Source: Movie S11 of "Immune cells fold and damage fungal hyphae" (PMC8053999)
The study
The authors film cultured macrophages meeting the fungus Candida albicans, which can grow as yeast cells or as long filaments (hyphae). They study how macrophages physically handle this fungus and test the role of the cytoskeleton and of surface receptors.

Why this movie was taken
It is part of the work on macrophage actin. A RAW264.7 cell (mouse macrophage line) expressing Life-ACT (green, marks filamentous actin) is filmed with live C. albicans of the wild-type clinical isolate SC5314. The legend gives no stain for the fungus and only green is seen in the frames supplied, so fungal cells may not be directly visible. Single panel; the legend calls it live 3D imaging, but how the planes were combined is not stated. The movie represents 103 min in 249 frames, so about 25 s per frame if evenly spaced. No clock or scale bar is visible in the first and last frames; the scale is not known.

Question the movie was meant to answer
Where is actin in the macrophage during its encounter with live C. albicans, and does its distribution change over time?

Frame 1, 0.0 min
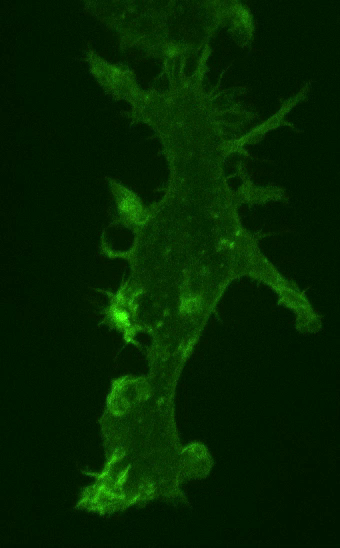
A macrophage moves and eats by assembling actin filaments against its membrane: branched networks push out ruffles and phagocytic cups, bundles form filopodia, and myosin can pull on filaments to generate force. In other work, receptors such as Dectin-1 recognise the Candida wall and trigger actin assembly around the fungus. Yeast can be enclosed quickly, but a growing hypha may outreach the cell, so the macrophage must grip or deform it. Life-ACT reports filamentous actin here, with some diffuse cytosolic probe; the fungus has no stated label and must be inferred from actin-free spaces or from how actin organises around it.

At the start this RAW264.7 cell is stretched and already active at its edges. F-actin is concentrated in folded ruffles at one end, a spiky cluster on one flank and several broad or finger-like arms, while the cell body holds only weak signal and scattered puncta. Fine filopodia or retraction fibres span the gap to a neighbouring macrophage. On the flank, a thin actin-rich arm curls around a round dark space, possibly a cup on an unlabelled yeast or hypha, though a membrane loop around medium would look alike. No dense actin structure yet marks a definite fungal contact inside the cell.

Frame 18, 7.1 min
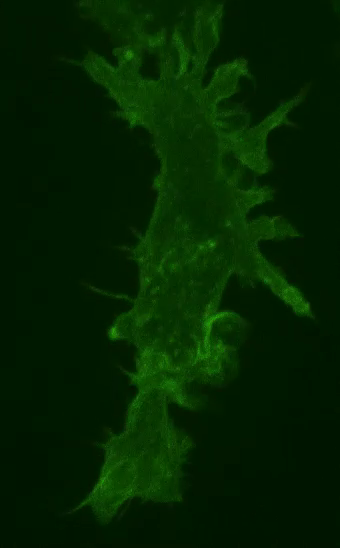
The macrophage is continually building and dismantling actin ruffles at its surface, with no lasting commitment to one site. On the flank that held the spiky cluster, actin-rich folds appear, round up and vanish within about one to two minutes; a broad rounded sheet present at 5.8 min is gone by 7.1 min, when curled ruffles crowd the narrow waist and its opposite side. The far end has meanwhile lost its dense folds and become a flatter sheet. This pace fits branched, probably Arp2/3-driven assembly followed by rapid disassembly, as in macrophage surface sampling and macropinocytosis, though no uptake can be confirmed. The arms on the opposite flank change shape but mostly persist, so they are probably anchored by adhesion.

The loop I suggested might be a cup had gone by 1.2 min, without leaving an actin-lined compartment, so a transient membrane fold is more likely. The new curl at the waist deserves the same caution: no fungal contact is established.

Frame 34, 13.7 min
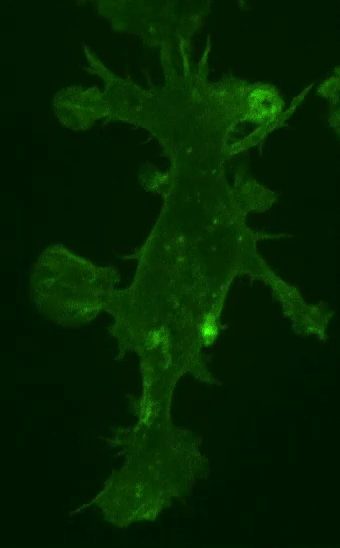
The macrophage keeps moving its actin assembly between sites, and one ruffle now goes through a fuller cycle. At the waist, the curled folds condense into a thick F-actin band by 8.3 min and fade; at 10.4 min a rounded, actin-rimmed membrane fold lies over the same region. A compact patch replaces it by 11.6 min, shrinks by 12.5 min and weakens by 13.7 min. This sequence resembles a circular ruffle closing, as in macropinocytosis, but a sheet collapsing onto the cell would look similar and no vesicle is resolved.

Meanwhile a broad, weakly labelled sheet swells from the opposite flank after 12.5 min. Near the neighbouring macrophage, a lobe growing since about 10.4 min now carries an F-actin ring around a small dark centre, a better cup candidate, though a fungal target remains unproven. Several arms I called persistent have thinned or been remodelled; the long lower arm and the oblique spike endure, probably through adhesion.

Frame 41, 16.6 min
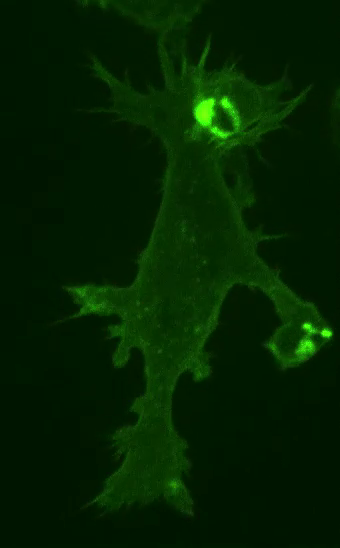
The macrophage now concentrates F-actin at two sites instead of scattering it among short-lived ruffles. In the lobe near its neighbour, the actin ring opens into a wider collar by 15.0 min. It then shifts toward the cell body, and between 15.0 and 15.8 min a dense crescent builds on its inner side. By 16.6 min a solid actin mass abuts a bright ring around an oval, probe-free space, while a spiky sheet spreads around it.

A structure that strengthens and moves inward over three minutes fits a phagocytic cup better than the fleeting ruffles seen earlier. The space could hold a yeast or a hyphal segment, but a large macropinosome would also exclude the probe. The lopsided mass may mark strong receptor signalling or force generation; neither is measured here.

Meanwhile the tip of the long arm gathers bright actin foci from 15.0 min and partly surrounds another dark space. The broad opposite-flank sheet collapses, the waist patches vanish and body puncta thin out, possibly because these sites compete for actin or its nucleators.

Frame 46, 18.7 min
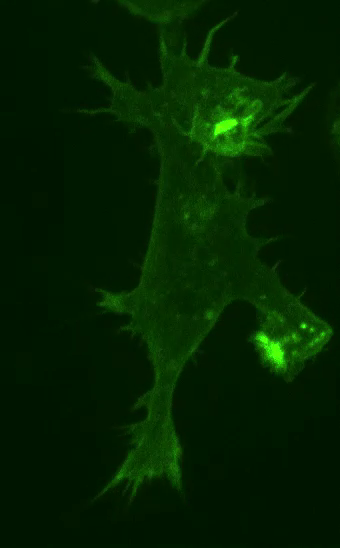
The macrophage closes or collapses its actin collar, then quickly dismantles it. In the lobe near its neighbour, the F-actin ring stays open until 17.4 min. Within about 25 s it folds into one thick band and the probe-free space is lost. The band compacts by 18.3 min and shrinks to a short bar by 18.7 min, amid weaker folds and radiating spikes. Contraction or inward assembly could close it, followed by cofilin-type filament turnover; neither is measured.

Losing the actin does not count against a phagocytic cup, because phagosome closure requires actin polymerisation to be reversed (PMC3694848), so a sealed cup should shed its coat. Losing the probe-free space is less expected around a rigid yeast or hypha, unless actin overlies it or it has left the imaged planes. Uptake followed by actin shedding and a collapsing circular ruffle therefore both remain possible.

At the arm tip, the second dark space also fills in. F-actin masses at the outer corner by 18.3 min, then on the opposite margin at 18.7 min, probably through new assembly or a sweeping fold. The arm broadens while the opposite-flank arm shortens and the far end narrows, suggesting that the cell is redistributing its spread area.

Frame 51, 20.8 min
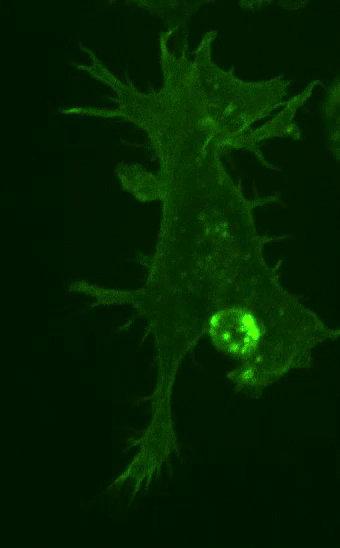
The macrophage moves its strongest F-actin assembly from the arm tip to the concave edge where that arm joins the body. At the tip, the actin mass condenses into a band behind a rounded membrane fold at 19.1 min, breaks into foci at 19.5 min and is gone by 19.9 min, leaving a weakly rimmed ruffle. An actin-edged sheet then bulges into the concavity at 20.4 min. By 20.8 min it is a nearly closed, lopsided ring with bright foci across its darker interior.

Growth within about 50 s suggests a fresh burst of branched assembly, probably Arp2/3-driven, rather than transport of the old mass. Foci in phagocytic cups can be podosome-like adhesions in other work, so this is a good cup candidate, but a circular ruffle fits equally and no fungus is established.

The bar near the neighbouring macrophage disappears by 19.5 min and its remaining folds fade. A new ruffle grows on the opposite flank, where the arm I described as shortening re-extends, so that retraction was temporary.

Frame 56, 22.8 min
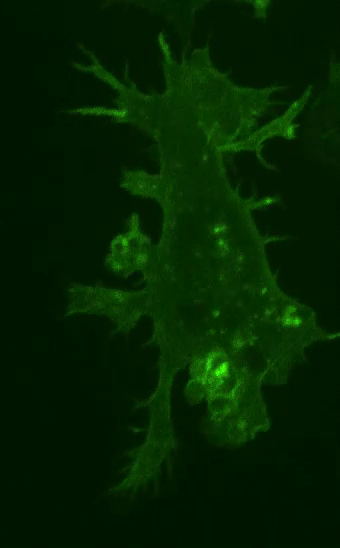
The macrophage collapses its cup-like actin ring within about 25 s and turns the concave edge into a protruding, ruffling lobe. By 21.2 min the ring has become compact F-actin masses above a spreading sheet, while another cluster flares near the arm tip; both have largely dispersed by 21.6 min. The sheet then pushes into the concavity, with a curved actin band near its edge at 21.6 min and small loops at 22.0 min. After a dimmer phase at 22.4 min, new actin-edged folds surround dark spaces by 22.8 min.

This leaves the cup reading open. No actin-lined compartment remains, but a sealed phagosome would shed its actin too and its unlabelled fungus could then be hidden; a collapsing circular ruffle fits equally. Branched assembly with fast turnover probably drives the lobe, perhaps recycling freed actin.

On the opposite flank, a new ruffle grows from 21.6 min into a multi-chambered fold, and the arm beside it broadens. Protrusion is therefore not confined to one site.

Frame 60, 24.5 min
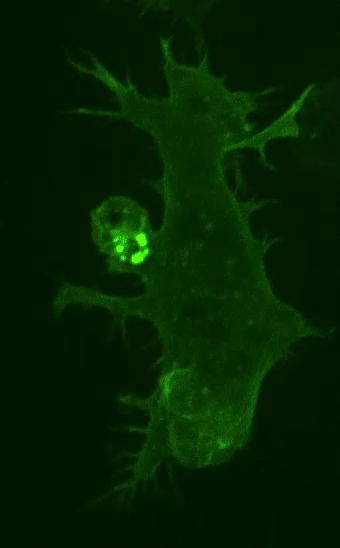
The macrophage now builds its strongest F-actin assembly in the multi-chambered fold on the opposite flank. One focus stands out there at 23.3 min. Two intense foci follow by 23.7 min and a cluster by 24.1 min, while a rounded membrane fold enlarges beside them; by 24.5 min some foci are thicker or joined. They stay near the body-facing side and strengthen over about 75 s, unlike the smooth ruffles that dispersed earlier. This suggests locally sustained nucleation, perhaps podosome-like foci gripping a surface, but actin patches on newly formed macropinosomes could look similar, and no fungus is established.

At the concave edge, the folds condense into a curved band and mass at 23.3 min, then break into a wedge and inner foci. A crescent replaces them by 24.1 min on the side nearest the narrow stalk to the far end, which I now call the long arm because the earlier arm has merged with the lobe. It then fades, fitting another transient ruffle. The lobe meanwhile fills much of the concavity and meets or overlaps the stalk. Body puncta also dim, possibly through competition for actin or its nucleators.

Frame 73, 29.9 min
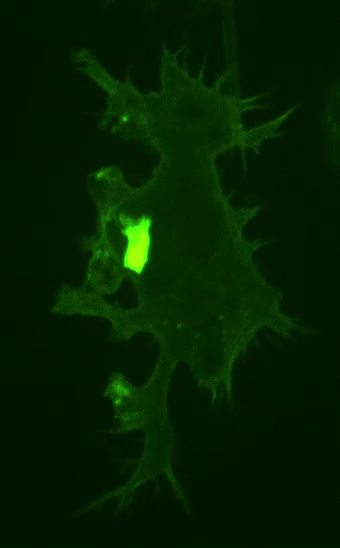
The macrophage now commits to one lasting F-actin structure. In the opposite-flank fold, the foci multiply into a rosette around a small dark centre by 25.3 min, and an outer patch flares at 26.2 min but is largely gone by 27.4 min. The rosette persists, fills in by 28.2 min, becomes a smooth-sided block by 29.1 min and lengthens by 29.9 min, as the cell body spreads around it.

Over five minutes of strengthening sets this apart from the ruffles and makes it the best candidate yet for fungal contact. In other work, macrophages holding partly engulfed hyphae build a persistent actin cuff around the filament. Foci merging into a sleeve-like block would fit that, probably through sustained receptor-driven nucleation, but a podosome rosette remains possible and no hypha is visible. The signal looks saturated, so late intensity gains cannot be judged.

Meanwhile the concave-edge lobe retracts to a spiky stump by 27.4 min, while a small ruffle grows on the long arm.

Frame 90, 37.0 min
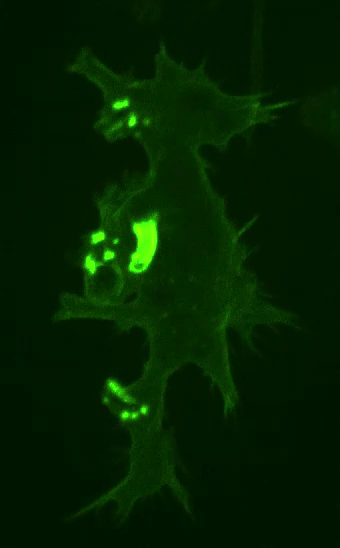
The macrophage holds its F-actin block and adds lasting foci at three more places, so my "one lasting structure" was premature. The block kinks by 32.4 min, throws a brief plume from its body-facing end at about 34.1 min, and then becomes a smooth curve. A lengthwise band shows inside it by 35.7 min, and its rounded end opens around a small dark centre by 37.0 min. This hints at a hollow sleeve and strengthens the actin-cuff reading. The bend could reflect force on an enclosed hypha, but uneven assembly could also reshape the actin, and no fungus is visible.

In the adjoining fold, foci brighten from about 33.2 min. On the long arm, the ruffle resolves into a bar facing a row of foci across a dark gap. In the lobe at the cell's broader end, faint foci flicker on and off until about 31.6 min, then intensify steadily only from 35.7 min. All lie along one flank, as contacts with a fungal filament might, although podosome-like adhesions could form there too. Their later persistence suggests sustained local nucleation. Meanwhile the cell body narrows, perhaps through myosin-driven contraction.

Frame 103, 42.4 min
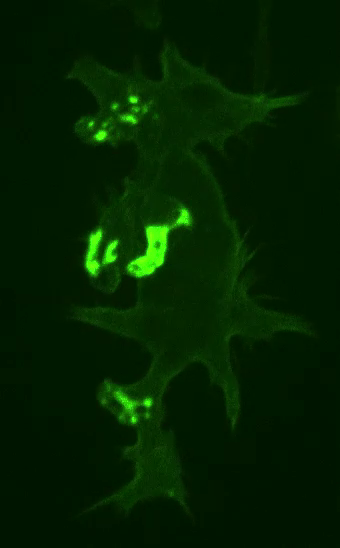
The macrophage sustains its F-actin block while sharpening its bend, and extends actin only from its body-facing end. A plume bursts from that end at 38.6 min and is nearly gone by 39.9 min. A thin tail then emerges from one corner by 40.7 min, and its tip broadens into a hooked patch by 42.4 min. The other end swings outward, giving a clear elbow with small dark gaps inside. A cuff around a bending hypha would fit, with brief actin waves on membrane beyond it, as on phagosomes in other work. Asymmetric assembly could also make the elbow, and no fungus is visible.

In the adjoining fold, separate foci merge into two facing bars across a dark gap, possibly opposite walls of another sleeve; this weakens a simple podosome reading there. The arm's bar and foci become bridged. In the broader-end lobe, by contrast, foci briefly align into a bar, then split and spread into a bulging margin, so actin there is still being reorganised.

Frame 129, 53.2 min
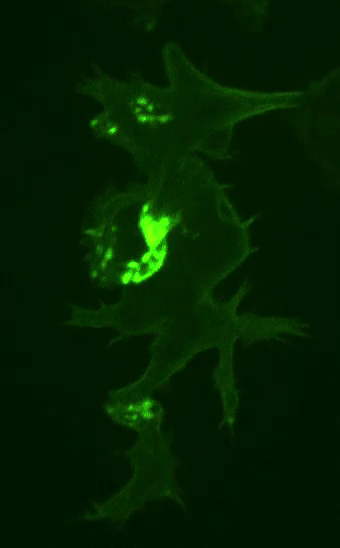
The macrophage keeps its main F-actin structure but turns it over internally, while actin at the satellite sites weakens. The block stays smooth until 47.8 min, although the tail at its body-facing end repeatedly thickens and thins. By 49.4 min the outward limb has broken into beads around dark gaps, while the body-facing end remains a solid mass. The limb partly refills by 51.5 min and is beaded again at 53.2 min, as two prongs grow from the solid end. This suggests local cycles of disassembly and renewed nucleation. Beads bordering a gap fit patchy actin around a hypha, but podosome-like clusters remain possible.

In the adjoining fold, the facing bars lengthen and bead by 49.4 min, then fragment and fade, so that possible sleeve was not durable. Actin may be shed after enclosure or when adhesion fails. A curved margin now borders a dark oval space between fold and block, possibly fungus, a vacuole or trapped medium. The long arm's bar condenses, then breaks into dimmer foci, while the broader-end foci become sparser.

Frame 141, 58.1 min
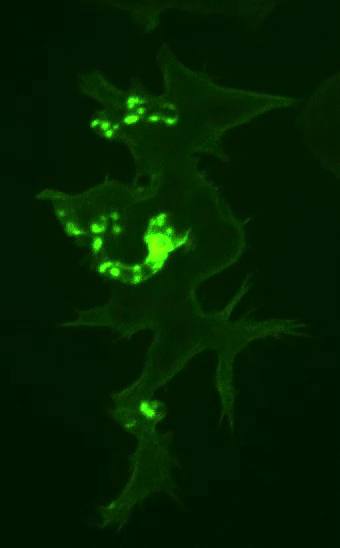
The macrophage links its main F-actin block to the adjoining fold, forming one curved track with actin along both sides. The block's prongs vanish by 54.0 min, and its outward limb opens into paired beaded walls that reach the fold's two brightening rows by 55.7 min, when the body-facing end is a clear ring around a dark centre. Roughly even spacing around a U-shaped, actin-poor core strongly favours a sleeve on a bent hypha over scattered podosomes, though no fungus is visible and the bending itself was not seen. The fold's fading therefore did not mean its possible sleeve was lost.

Actin assembly then shifts back along the track: the ring and nearby limb fill by 56.5 min, a plume rises from that end at 57.3 min and breaks into beads, while the fold's rows thin to separate foci. Local nucleation and disassembly probably alternate along a lasting contact.

The fold's outer margin also extends a new arm, and broader-end foci strengthen while the long arm's foci dwindle to one main patch.

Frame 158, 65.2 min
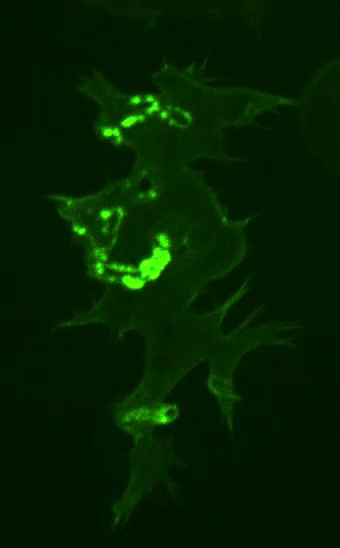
The macrophage keeps its curved F-actin track in place while continuously rebuilding it. At the base of the U, beads join by 60.6 min into two nearly continuous rails around an actin-poor core, which remain at 65.2 min. Their spacing hardly changes, as expected around an object of fixed width, which further supports a sleeve on an unlabelled hypha. The adjoining fold's paired foci strengthen until 61.5 min, then thin to weak lines and scattered foci. At the body-facing end, actin veils spread into the cell around 60.6 min and from 61.9 to 64.4 min. At 61.9-62.3 min they briefly outline round compartments beside the track, and by 65.2 min only a compact block is left. Such pulses probably reflect bursts of actin assembly on nearby membrane, perhaps around macropinosomes or other vacuoles, followed by disassembly.

On the long arm, the remaining patch becomes a short bar ending in a ring around a dark centre, so its earlier dwindling was not abandonment; a second small sleeve is plausible. The broader-end foci build a bright crescent at 61.5 min that thins into an oval ring, while neighbouring foci line up. In the neck between the broader end and the cell body, small foci gather around a lasting round void, either fungus in cross-section or a vacuole.

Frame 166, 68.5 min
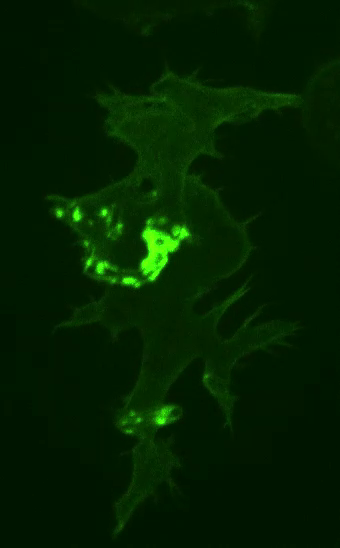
The macrophage abruptly dismantles the F-actin at its broader end while enlarging the body-facing end of its main track. At the broader end, foci fuse into short rails by 66.5 min and the oval ring lengthens into a hairpin around a dark core, suggesting another sleeve. These thin by 67.3 min and are gone by 68.1 min, leaving faint arcs in a lobe whose edges remain visible, so focus loss alone is unlikely. Such coordinated loss suggests that nucleation stopped and filaments were severed, perhaps after enclosure or release; neither can be distinguished here.

At the track's body-facing end, a veil reaches into the cell by 66.5 min. Unlike earlier pulses, it is followed by a bright ring around a dark centre at 66.9 min, which grows into a branched mass with several gaps by 68.5 min. The U's base persists as thinner, beaded rails, and the area of dense actin on the track as a whole is slightly smaller at 68.5 than at 66.5 min. The track therefore redistributes its own actin, with no sign that actin freed at the broader end feeds it.

Foci at the neck void fade but the void remains, so actin does not hold it open. The long-arm bar splits into two clusters.

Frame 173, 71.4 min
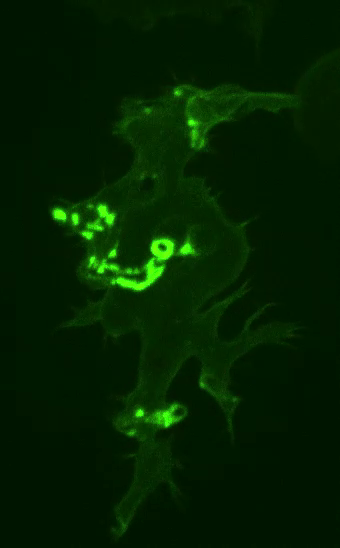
The macrophage strips excess F-actin from the body-facing end of its main track, leaving a sharp collar, and rebuilds actin along the rest. The branched mass loses its outward spikes and condenses into a block by 69.8 min. By 70.6 min it is opening into looped walls, and by 71.4 min it is a thick ring around a dark centre, still joined to the track. A ring could be an actin sleeve cut across where a hypha turns out of plane, or a collar at its tip; a vacuole could look alike, and no fungus is visible.

The nearby rail thickens from 70.6 min and the adjoining fold's foci enlarge, suggesting renewed nucleation along a lasting contact. A separate focus beside the ring grows into a wedge with faint arcs, possibly marking a membrane compartment.

The broader end's loss of actin was only a pause: a new fold forms near the neighbour-facing arm by 71.0 min and gains bright foci by 71.4 min. The long-arm clusters scatter, then reassemble into a bar and ring.

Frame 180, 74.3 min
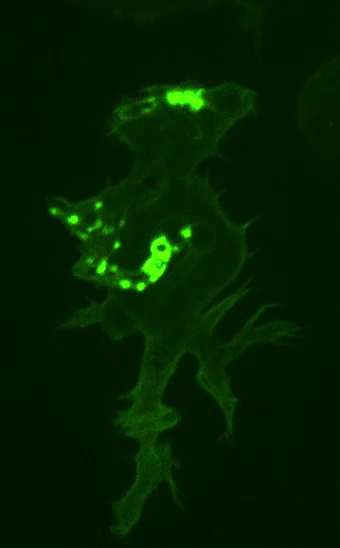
The macrophage withdraws F-actin from the long arm and thins it along much of its main track, while keeping the collar and rebuilding at the broader end. The arm's bar and ring weaken by 72.7 min and are gone by 73.1 min, leaving a faint fold across the arm. As at the broader end earlier, membrane outlasts the dense actin, so local disassembly is more likely than retraction.

At the broader end, the neighbour-facing arm thins and retracts between 71.9 and 73.1 min, probably through lost adhesion and contraction. Foci lining its base persist to 73.5 min; by 73.9 min they have been replaced by a solid block at the outer edge, suggesting new nucleation or rapid clustering of membrane-bound actin.

On the main track, the collar keeps its dark centre while branches from the wedge join it, then shrink to one focus. That stability favours a lasting target, still unseen. The limb next to the collar stays thick, but the U's base breaks into beads and the fold's foci shrink, so the track's dense area falls by about a third between 71.9 and 74.3 min. The renewed assembly I described there was brief.

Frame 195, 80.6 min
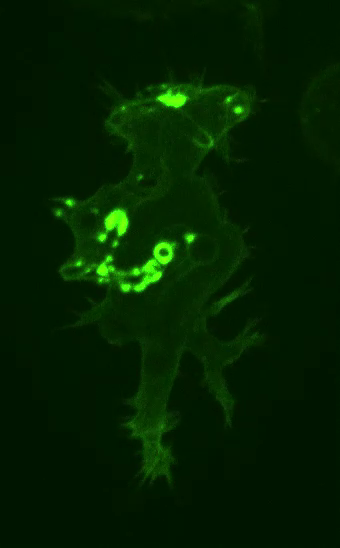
The macrophage now rebuilds F-actin along the second limb of the U and caps that limb's inner end. In the adjoining fold, scattered foci line up by 76.4 min, form two parallel rows by 78.5 min and thicken at their inner ends. By 80.6 min these join into a hairpin over a dark core. Because this limb carried paired actin before losing it, regrowth along the same line suggests local nucleation on an existing contact and strengthens the case for a sleeve on a bent, still unseen hypha. In the outer part of the fold, a round, probe-poor compartment becomes visible by 79.3 min; it could be a vacuole or a fungal cell.

At the other end, the collar gains a veil by 76.4-77.2 min and a thick tail by 79.7 min, then sheds both. It is left as a clean ring beside paired, beaded rails, so bursts of assembly again come and go around a lasting core.

The broader-end block repeatedly splits and shifts, so its actin is not fixed to one spot. The long arm's tip retracts steadily and a side arm shortens late, probably as adhesions release under contraction.

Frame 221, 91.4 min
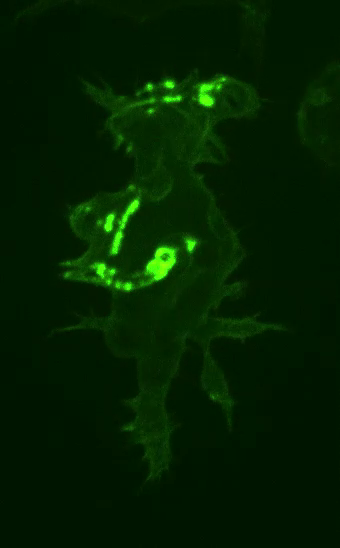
The macrophage dismantles the hairpin in the adjoining fold and rebuilds F-actin mainly along its body-facing side. The inner cap I read as closure is gone by 82.2 min, leaving one beaded line that briefly thickens at its inner end at 84.3 min. The beads then merge into a nearly continuous rod by 89.7 min, while a short parallel bar grows across a dark gap from about 86.8 min. Renewed nucleation along a lasting, one-sided contact could explain this, but the missing opposite wall weakens the case for a complete sleeve here. The round compartment in the outer fold persists and gains a thin actin rim with small foci. It is about twice as wide as the spacing of the track's rails, so a macropinosome, vacuole or rounded fungal cell could fill it.

The collar fills almost entirely at 84.3 min, then regains its dark centre. It drifts by less than half its own width while the adjoining track thickens and the U's base thins to beads, so turnover continues around a probable, still unseen hypha.

At the broader end, dense actin nearly vanishes by 86.0-86.4 min, returns as a block by 87.6 min and splits again, probably reflecting pulsed assembly. The side arm re-extends into a long spike, so its shortening was temporary.

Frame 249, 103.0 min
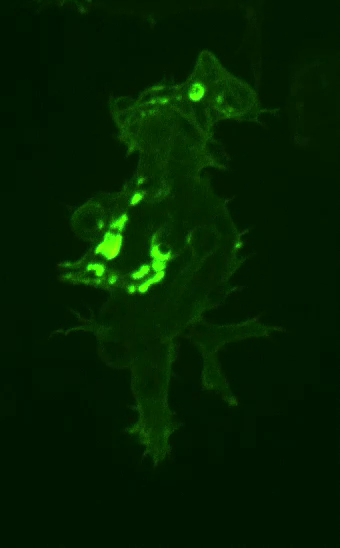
The macrophage ends the movie still recycling F-actin around the same curved track, so its distribution stays dynamic while its main site persists. In the adjoining fold, the rod and short bar join at their inner ends by 93.4 min and close into a narrow loop around dark gaps by 95.1 min. The opposite wall was therefore only temporarily missing, which restores the sleeve reading. Actin then concentrates toward the outward end, forming a solid block there by 97.2 min and again at 103.0 min, with beads trailing inward. Local assembly and severing probably alternate along a lasting hyphal contact, but no fungus is visible.

The collar fills and flares into spikes, stays without a clear hole for about eight minutes, re-forms a clean ring close to its earlier place at 100.9 min and opens into a crescent by 103.0 min as the nearby limb becomes two beaded rails. The round, thinly rimmed compartment in the outer fold lasts to the end, and another faint one, seen intermittently since about 80 min, is clear again beyond the collar by 101.3 min. Their lasting roundness with little actin fits vacuoles or sealed phagosomes, though their contents are unknown.

At the broader end, the block disperses by 97.2 min, returns and finishes as a compact ring, while the outer spike retracts by 99.3 min.

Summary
The macrophage assembles actin filaments against its membrane, and Life-ACT shows it switching from brief surface sampling to long-lived local structures. For about the first 23 min, ruffles and cup-like rings formed and collapsed within minutes, including rings at 16.6 and 20.8 min. Some may have been phagocytic cups: the authors' legend reports engulfment, and phagosome closure requires actin polymerisation to be reversed (PMC3694848), so the loss of actin does not exclude uptake. From 23.3 min, foci in a flank fold strengthened into a dense block, which persisted and developed an elbow by 42.4 min. By 55.7 min the block and adjoining fold formed a curved, U-shaped track with actin on both sides of an actin-poor core. The macrophage kept this track to 103.0 min while walls beaded, fused, faded and returned. Satellite sites were less durable: actin vanished from the broader end by 68.1 min and the long arm (the stalk to the far end) by 73.1 min, and returned at the broader end by 71.0 min. Alternating nucleation and severing along a hyphal contact, probably receptor-driven, would explain this, but neither fungus nor regulators were seen.

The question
The movie partly answers the question. It clearly shows that macrophage F-actin changes over time: from scattered, brief ruffles (0.0–22.8 min) to dense foci and blocks (24.5–42.4 min), then to a curved, paired-wall track that is continually remodelled (55.7–103.0 min). The frames at 0.0, 20.8, 42.4, 68.5 and 103.0 min show the sequence. Actin is not confined to that track; the broader end and long arm also build it. The frames do not show directly where actin lies relative to *Candida*, because the fungus is not visible. The authors' legend places the actin around phagosomes, and the persistent actin around a hypha emerging from a mother yeast. A sleeve around a bent hypha agrees with this, and in the companion movie S10 similar actin bands and beads surround a stained filament. Which structure holds the mother yeast cannot be told, and podosome-like adhesions or vacuole coats remain possible locally. One cell cannot show how typical this is.

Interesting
First, the collar at the track's body-facing end repeatedly fills, flares and clears near one place (70.6–103.0 min), although its hole is lost for about eight minutes after 92 min. The macrophage may pulse nucleation and disassembly around a lasting target. In other work, actin cuffs on *Candida* hyphae last at least 90 min while their actin turns over, but they encircle only the neck of the phagosome (PMC5897098). Here actin lines a long stretch. The cycling is clear; the cause is not. Filming labelled hyphae with Life-ACT, then adding formin, Arp2/3 or myosin II inhibitors, would test it: those cuffs needed formins rather than Arp2/3, whereas Arp2-mediated nucleation was linked to actin rings around hypha-containing phagosomes elsewhere (PMC10581180).

Second, dense actin disappears at satellite sites while the membrane remains. This does not look like simple competition: the track's dense area did not rise when the broader end lost its actin at 68.1 min, and it fell as the long arm emptied at 73.1 min. Local signals at each site may instead switch assembly off, perhaps at closure or release. Saturation and focal shifts limit this comparison; unsaturated volumetric imaging with a marker of phagosome sealing could test it.

Third, the track walls alternate between beads and continuous rails (49.4–103.0 min), while the rails at the U's base keep a nearly constant spacing when both are resolved. That fits a target of fixed width, gripped by adhesion-like units that merge during stronger assembly. The pattern is clear; an adhesive role is speculative. Imaging vinculin, integrins and myosin II, with integrin or Dectin-1 blockade and hyphal shape tracking, would test it.

